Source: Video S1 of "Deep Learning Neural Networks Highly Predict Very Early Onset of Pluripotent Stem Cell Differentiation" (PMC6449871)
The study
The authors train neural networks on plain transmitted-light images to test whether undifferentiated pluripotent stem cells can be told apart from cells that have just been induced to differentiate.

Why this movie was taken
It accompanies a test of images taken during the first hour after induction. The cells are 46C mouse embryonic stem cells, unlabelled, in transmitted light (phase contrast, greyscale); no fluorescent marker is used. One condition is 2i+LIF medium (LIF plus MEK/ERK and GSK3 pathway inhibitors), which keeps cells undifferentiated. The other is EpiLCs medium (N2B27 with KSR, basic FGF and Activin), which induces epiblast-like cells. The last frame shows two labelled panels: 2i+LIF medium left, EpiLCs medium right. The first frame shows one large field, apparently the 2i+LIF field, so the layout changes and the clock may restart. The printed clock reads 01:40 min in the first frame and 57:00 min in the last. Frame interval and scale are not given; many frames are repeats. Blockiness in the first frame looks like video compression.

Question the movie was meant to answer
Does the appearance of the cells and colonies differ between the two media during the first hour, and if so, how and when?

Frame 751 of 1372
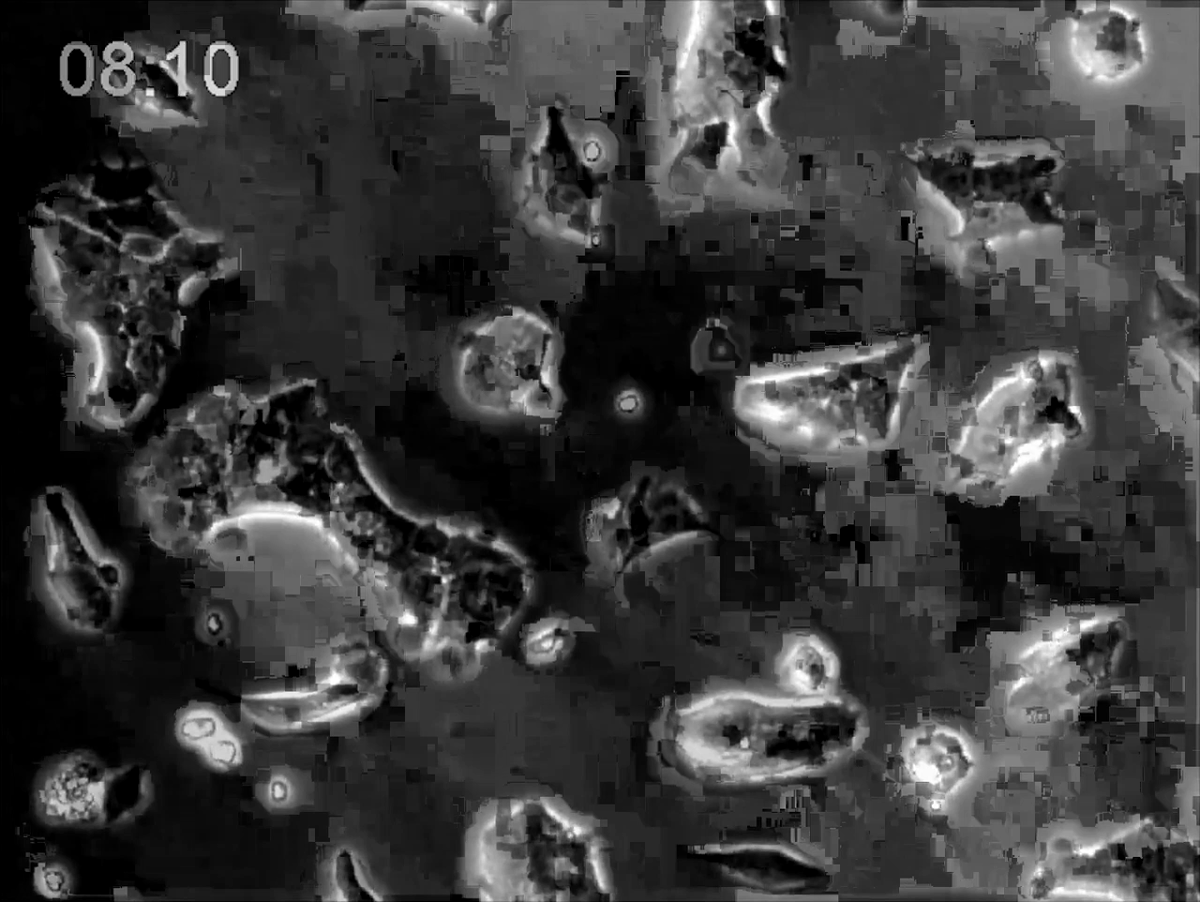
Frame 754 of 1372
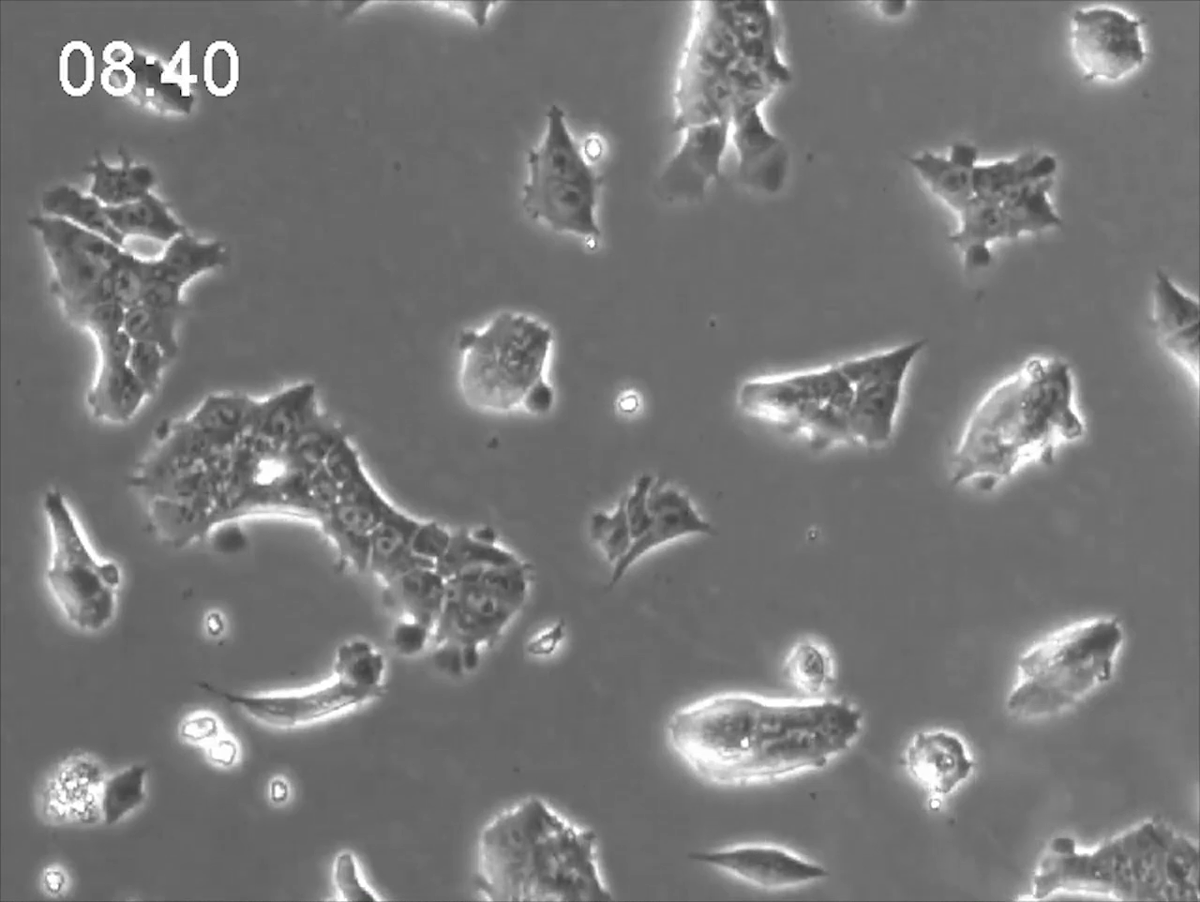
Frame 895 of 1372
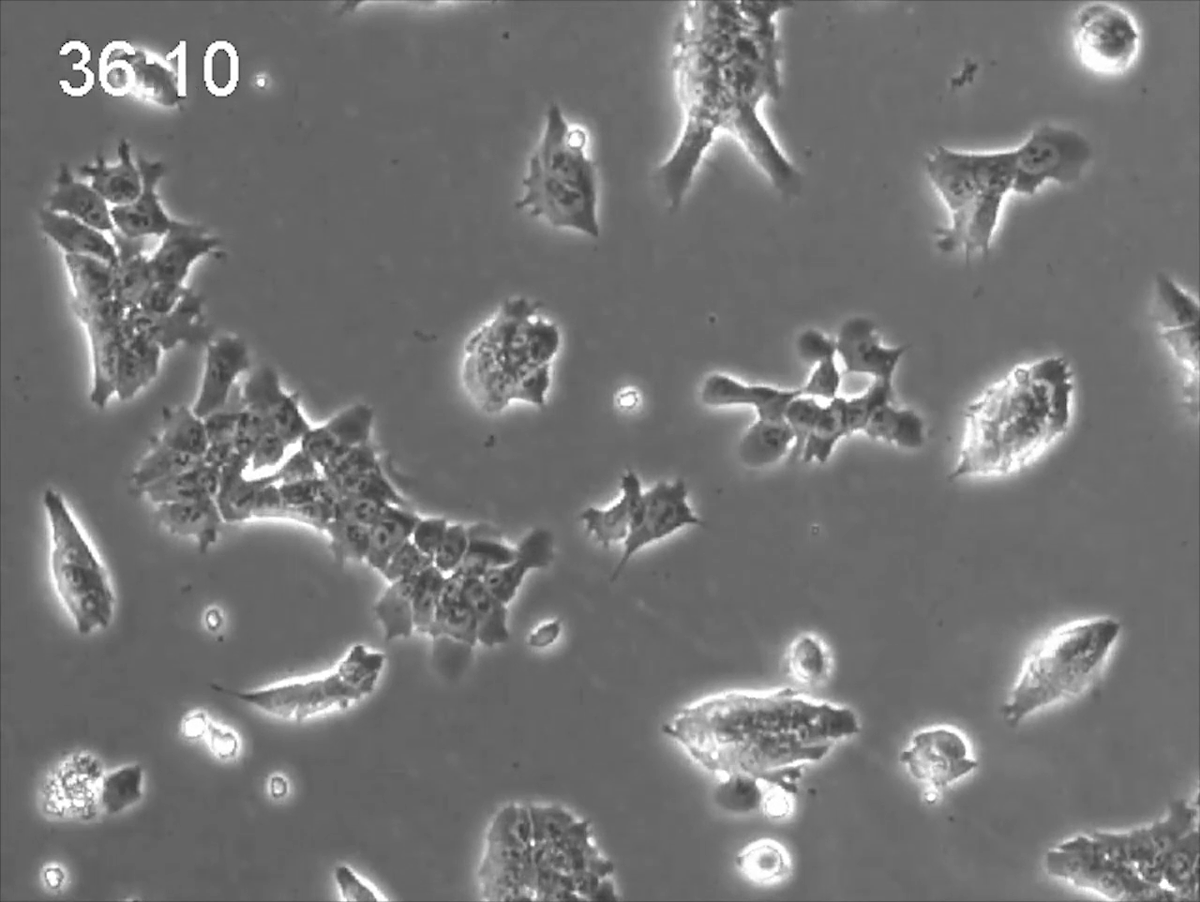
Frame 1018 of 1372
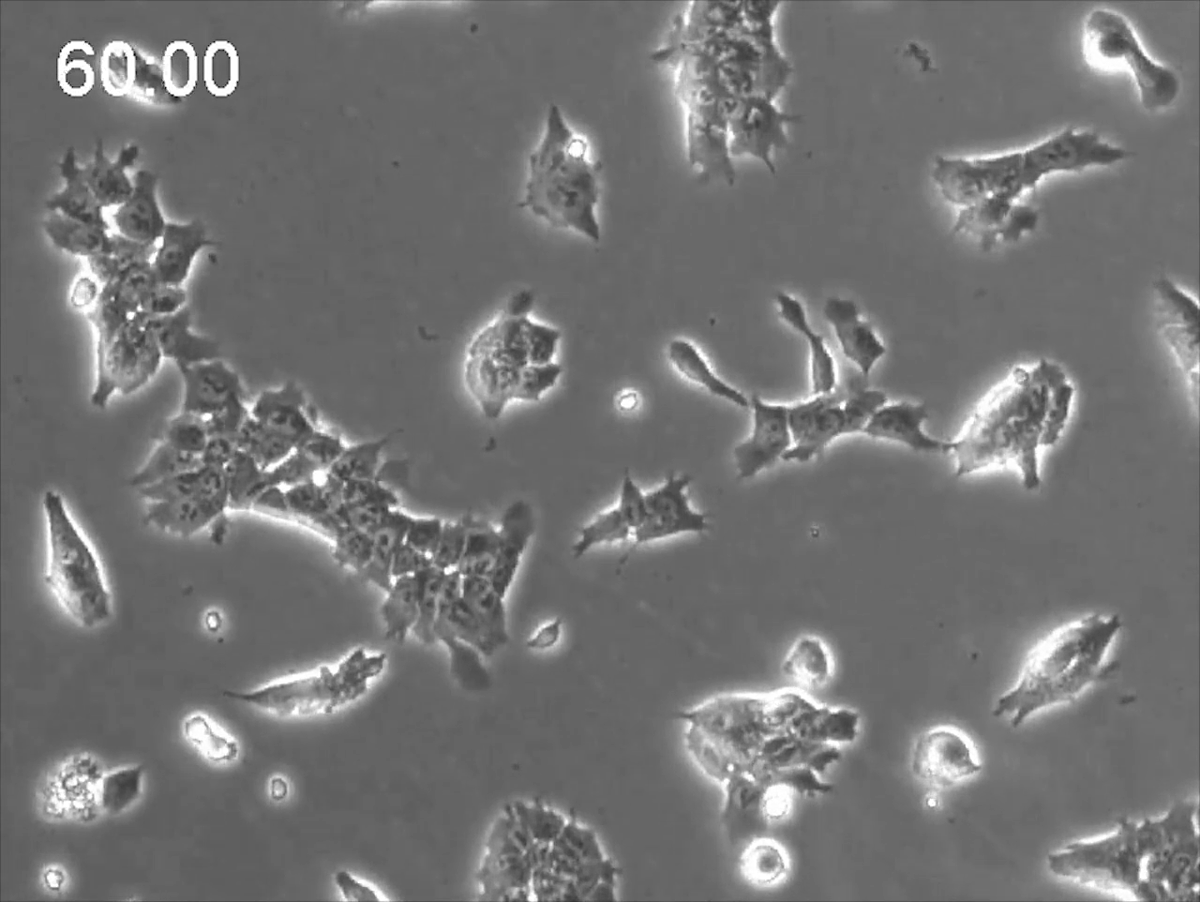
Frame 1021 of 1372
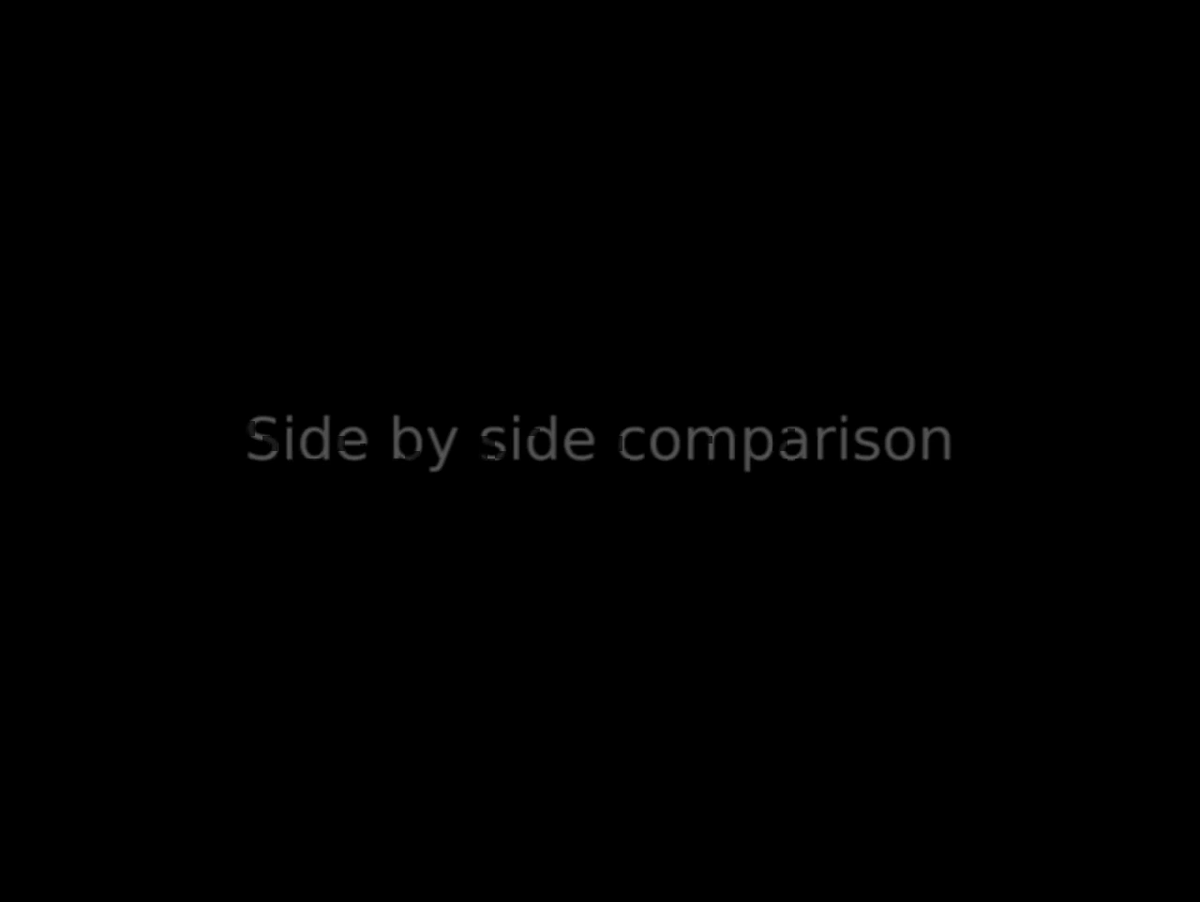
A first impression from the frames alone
A taut concave arc largely resists the protrusive response for the hour. Frames show the upper inner arc keeping a smooth, bright halo to 60:00, with lobes mainly at its ends, while other margins of the same cluster become lobed and spiky. These cells share the same medium, so the signal alone cannot set the response. In epithelia, concave edges often carry supracellular actomyosin cables that suppress lamellipodia. A similar cable in stem cells leaving 2i is an inference.

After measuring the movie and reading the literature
One smooth colony edge stays quiet among ruffling neighbours
As mouse stem cells leave the naive state and their colonies sprout lobes, one bright inward-curved stretch of one colony stays smooth for the hour, but 7 of the 11 inward-curved stretches in that field did sprout, so curvature alone does not explain it.

When mouse embryonic stem cells are moved from 2i+LIF to EpiLC medium, their colonies throw out dark, flat lobes within minutes. The first reader noticed one stretch of one bent colony that did not. That is real, for one arc in one field. From 08:40 to 60:00 the upper inner arc remains a continuous bright line, its roughness falls from 1.55 to below 0.8 px, and 0 of 31 positions along it carry a sizeable lobe. A real lobe copied onto it is detected in 9 of 9 trials, though 9-px lobes barely register.

The arc is quiet, not inert. A large lobe lies under its left third early on and is gone by about 46 min; a tiny dark patch lies below it at about 13-30 min and vanishes. The right half of the same concavity does become lobed. The arc also flattens, curvature falling from 0.0120 to 0.0047 per px.

The proposed cause has two parts. That concave edges as such resist came out against: 7 of 11 concave runs in the field form lobes, and lobe occupancy is higher on concave than convex windows, 0.101 against 0.049. The north-east edge of the same colony is smooth and concave at 08:40 yet lobes by about 25-30 min; the right side of the left colony sends out a large lobe. The left colony's other concave side stays smooth, agreeing with the finding.

That a tense multicellular cable lies on this particular edge is untested. There is no actin or myosin channel and no cutting. Favouring it, the line passes at least two cell borders with little notch and straightens, and damaged frames suggest it preceded the lobes. A similar phase edge in keratinocytes over non-adhesive gaps carried actin cables. Mildly against, the source paper's low-resolution phalloidin shows no obvious cable on other bent colonies. Steepness alone is a near-equal rival: 4 of 5 bright concave runs are lobe-free and 0 of 6 dim ones, but this is post hoc, two of the four are doubtful, and bright halo hides small lobes.

The source paper reports only flattening, protrusions and whole-colony shape. Curvature-dependent cables and lamellipodia are established in MDCK cells. This is probably a new instance of a known behaviour, useful mainly as a caution that curvature alone did not predict which edges responded here. Actin and myosin imaging, with laser cutting of several matched smooth concave edges, would decide.

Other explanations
1. Edge steepness itself, whatever the curvature or tension (about 35%). FOR: 4 of 5 concave runs with halo >=50 are lobe-free, 0 of 6 with halo <50. Field-wide, lobe-free windows go 1%, 21%, 47%, 60% from dimmest to brightest. AGAINST: the grouping is post hoc and runs share colonies. Two of the four lobe-free runs are doubtful: one lies on an elongated neighbour merged into the mask, one is the notch where a round cell sits on a colony. Without them it is 2 of 3. Bright halo hides small lobes (9-px implants barely detected). Occupancy is not monotonic: 0.029 at halo 50-70, 0.044 at >=70. The NE edge looked bright at its middle at 08:40 and still lobed.
2. Curvature sensing alone (about 5%). FOR: established in MDCK; lobe-free fraction is higher in the concave windows (0.39 of 80; 0.56 of the 25 most concave) than convex (0.22), but this arc and its flank supply many of them. AGAINST: 7 of 11 concave runs lobe, including the NE edge and the left colony's right side.
3. Chance or delay (about 12%). FOR: 25% of windows are lobe-free; the middle of the NE edge lobed only at about 25-30 min. AGAINST: the arc's small patch disappeared and its edge became smoother.
4. Halo or compression artefact (about 3%). AGAINST: implanted real lobes 15 px or wider are detected on the arc.

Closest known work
Nearest: PMC4309897 (opened): keratinocytes over non-adhesive gaps; high-contrast phase edge without lamellipodia, supracellular actin cables, curvature dependence. Same appearance; differs in cell type, engineered gap, actin shown.
PMC12527913 (opened): MDCK, fewer cells form lamellipodia at concave than convex edges. Our field does not follow that rule.
PMC10482382 (opened): MDCK colonies, actin cables at concave and focal adhesions at convex edges.
PMC11509671 (opened): contractile actin ring tied to adherens junctions around naive, not primed, human ES colonies; whole colony, fixed cells.
PMC7875115 (opened): mouse ES cells leaving 2i+LIF on gelatin bleb and spread as membrane tension falls; hours to days, no edge geometry.
PMC4585749, PMC6802214 (not opened, search abstracts): human colony-edge actin/myosin and cornerstone adhesions.
Left as new: only the setting, one quiet edge of a mouse ES colony in the first hour out of 2i, beside concave edges that respond.

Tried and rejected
Early segmentations failed (incomplete masks or filled frame border); a check gave no output. Outward mask displacement was rejected as a lobe measure: rigid shift and halo inflate it (the arc scores ext>8 in 22% of time with no lobe there). Ridge tracking left of x about 225 jumps in some frames (min y 478-490), so arc shape uses x>=225 or 235-315. A lower lobe rate at concave edges was looked for and not found: occupancy went the other way, and the point-wise correlation of concavity with dark lobes is 0.04. The 2i field was inspected by eye only, clean frames 48:50-60:00; it is quiet generally, so it cannot test edge specificity.

